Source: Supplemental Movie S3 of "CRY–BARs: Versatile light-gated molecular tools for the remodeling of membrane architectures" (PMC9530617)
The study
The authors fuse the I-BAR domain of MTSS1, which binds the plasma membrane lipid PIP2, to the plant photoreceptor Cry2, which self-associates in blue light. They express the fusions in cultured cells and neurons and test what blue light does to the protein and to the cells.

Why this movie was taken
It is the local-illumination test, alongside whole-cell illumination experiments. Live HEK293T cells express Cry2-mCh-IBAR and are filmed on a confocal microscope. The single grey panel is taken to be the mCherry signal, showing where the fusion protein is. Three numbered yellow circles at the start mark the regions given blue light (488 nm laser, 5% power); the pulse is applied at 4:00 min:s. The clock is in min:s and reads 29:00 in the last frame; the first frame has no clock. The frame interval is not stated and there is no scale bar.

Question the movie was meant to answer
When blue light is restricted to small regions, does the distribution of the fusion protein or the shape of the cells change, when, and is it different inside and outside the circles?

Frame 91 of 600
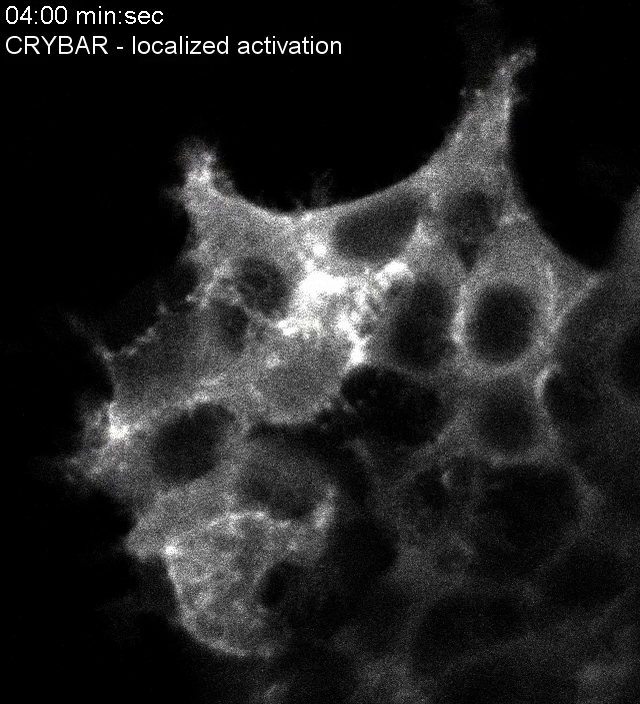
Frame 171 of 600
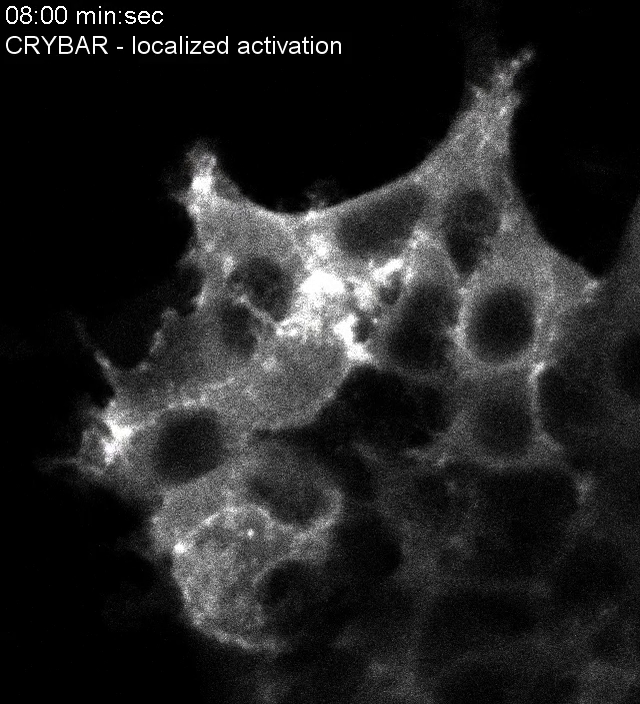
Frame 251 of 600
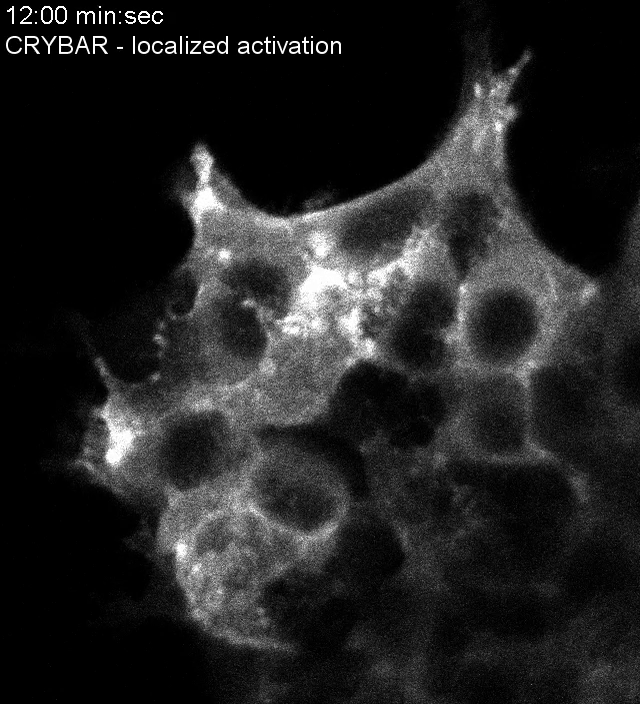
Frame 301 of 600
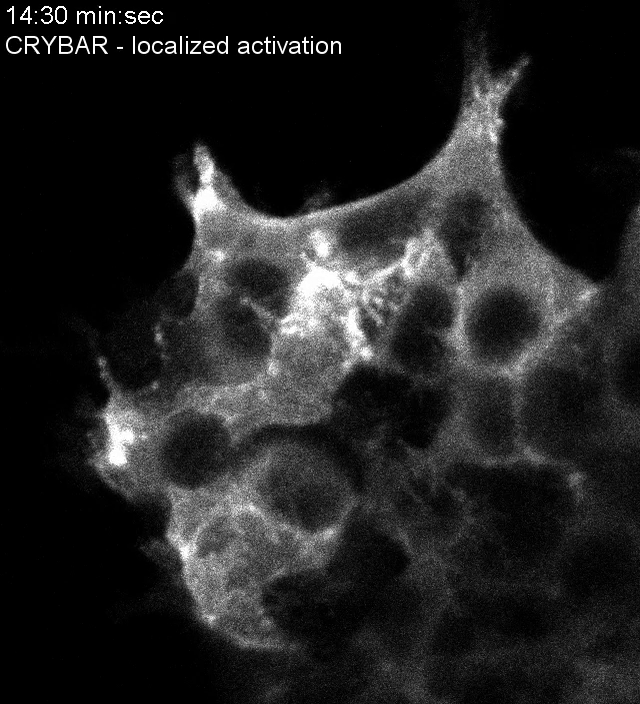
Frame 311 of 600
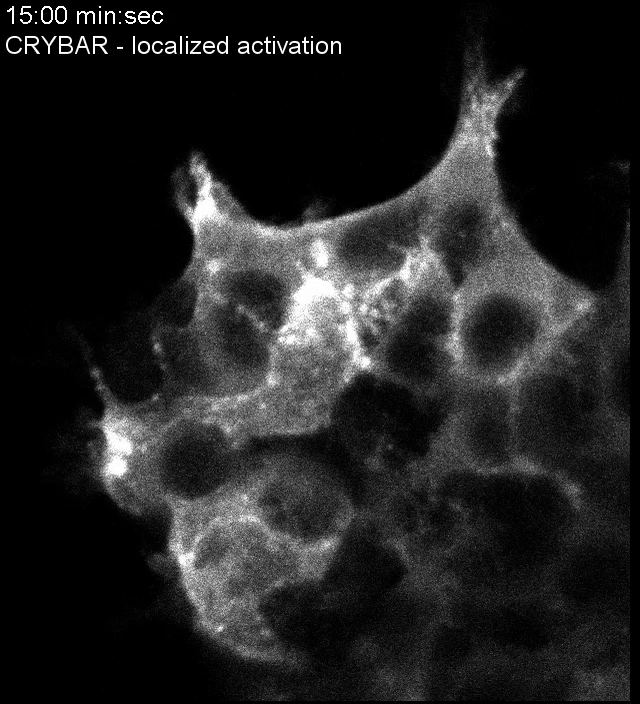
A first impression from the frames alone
Light-triggered deposits keep growing for more than ten minutes and outlast the light by over twenty. Seen: fusion at all three lit edges rises together from 2:30. It is greatest at about 15:00-16:00 in regions 1 and 2, and at 17:30-19:00 in region 3. Bright spots remain at 29:00, although the average in the circles is back near its start. Known: Cry2 relaxes over minutes in the dark, and small clusters dissolve within about ten minutes. Inference: a short local pulse may be stored, either as stable clusters or because gathered I-BAR and folded PIP2-rich membrane hold each other in place. Simple packing of retracting membrane could also explain the late growth.

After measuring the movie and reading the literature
Long deposit growth likely reflects repeated light pulses
Protein does build up for over ten minutes at all three lit cell edges, but it climbs in steps every sixth image, so the light was probably given repeatedly rather than once, and the build-up fades once the first 30-image series ends.

No acquisition record, laser trace or membrane marker is available, so the cause below is inferred from one movie with three lit regions and one supporting movie.

The build-up is real in 3 of 3 lit regions. They rise together from clock 2:30 and reach about 1.5 times their start, while the median unlit edge barely changes. Bright residues remain at 29:00 clearly in 2 of 3 regions; averages return below start in regions 1 and 3, not region 2. The quoted peaks at 15:00-19:00 describe the brightest, partly clipped pixels; circle averages peak at 8:30, 14:30 and 11:30.

What is doubtful is the single short pulse. The rise is a staircase: 11 of 12 region-steps at 2:30, 5:30, 8:30 and 11:30 are the largest in their neighbourhood (p = 0.0005 allowing any of six phases), but a step at 14:30 appears in only 1 of 3 regions. Every step contrast exceeds 300 unlit discs, though unlit areas also rose slightly at the first two steps. Independently, in 5 of 5 cycles one pair of images differs only a third as much as usual, so the scans were closer together; this vanishes in the second series, after a canvas jump at 15:00. Fig. 5B has the same steps. The neuronal movie shares the step period (p = 0.011, 7 of 8 steps) but its timing dip is not established.

I infer that regional blue light was repeated about every six scans, although legend and figure mention one pulse. Then the biology is ordinary: doses add up, and after the series ends the excess halves in about 3.5 minutes. That fits Cry2, whose small aggregates dissolve within ten minutes while large ones can last an hour. In the whole-cell movie, clusters also peak in light and fade after it. The remnants outlast the probable last light by about 14 clock minutes, not over twenty.

Membrane packing probably contributes: area shrinks at regions 1 and 2, and region 3's brightest pixels peak three minutes after the series ends. It is untested here.

The apparent rise before the labelled light is most likely a labelling error: Fig. 5B places the light before the rise.

A stored state for the residues stays possible but weakly supported, and persistent large Cry2 clusters are already described. The original acquisition file would settle the light schedule.

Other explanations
1. One short pulse stored by stable clusters or an I-BAR/PIP2 fold (reader's view). For: printed legend; remnants in 2 of 3 regions about 14.5 clock min after k30. Against: does not predict the staircase; excess halves in 3.5 min. 0.07.

2. Packing of retracting membrane. For: area in the window falls 5591 to 4155 (region 1) and 9559 to 5878 (region 2); region 3's brightest pixels peak about 3 min after k30. Against as main cause: no periodic steps expected; region 3's area grew to k22 while its signal rose. 0.06 as main cause, about 0.5 as contributor. Untested: no membrane marker.

3. Imaging laser keeps Cry2 active. Against: most unlit edges do not gain; lit edges fall under continued imaging. 0.02.

4. Acquisition artefact every six scans (e.g. refocus or a pause changing measured intensity) without light. For: the cycle is real, a pair at k5 exists before the main rise, and unlit area rose slightly at k6 and k12. Against: step contrast in each lit circle exceeds all 300 unlit discs. 0.03. Video coding (file frames 61, 121, 181... are multiples of 60) is unlikely: no refresh within duplicates, no steps in series 2, same steps in Fig. 5B on another time axis.

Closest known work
Nearest, opened: PMC5601944. Small CRY2 aggregates dissociate within 10 min; large clusters of several variants persist at least 1 h in dark, attributed to light-insensitive secondary avidity. Same idea as the stored pulse; differs: cytosolic variants, no I-BAR. Left as new: only that remnants of an I-BAR fusion last about 14.5 clock min after the last probable light, in 2 of 3 regions of one movie, mechanism untested.

PMC9530617 (source, opened): same construct; growth in Fig. 5B, reversal in Fig. 4; the dark tail of the local test and the six-image cycle are not discussed.

PMC6406598 (opened): after one 488 nm pulse LARIAT clusters grow about 5 min and disassemble in about 30 min in S2 cells, within 10 min in human cells. Same growth after a pulse; differs: CIBN-MP, not membrane.

PMC9763335 (opened): CRY2 vesicle clustering, behavioural recovery tau 6.35 min.

PMC5482817 (opened): CRY2clust reversible after light stops.

PMC9998662 and PMC2682576: search results only, not opened.

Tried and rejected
Global gain or bleaching: cell mean and percentiles nearly flat. Video key frames: see rivals. Chance: post hoc p = 0.00015 corrected to 0.0005 for best of six phases. Long pause at the splice: change across 30-31 is 111.5e-4, near two normal intervals (lag 1 = 61, lag 2 = 121), though the canvas change adds to it. Close pairs as repeated images: fine-noise correlation about 0.03, so separate scans. S2 dark decay: whole-edge measure peaks 13:30 in light, halves about 6 min after light off (1.5-2.5 min in single windows, noisy). S1A measure drifted upward and could not be used. Timing dip in S8: not established (p = 0.82). Timing dip in S5: absent, but too few images to weigh much.

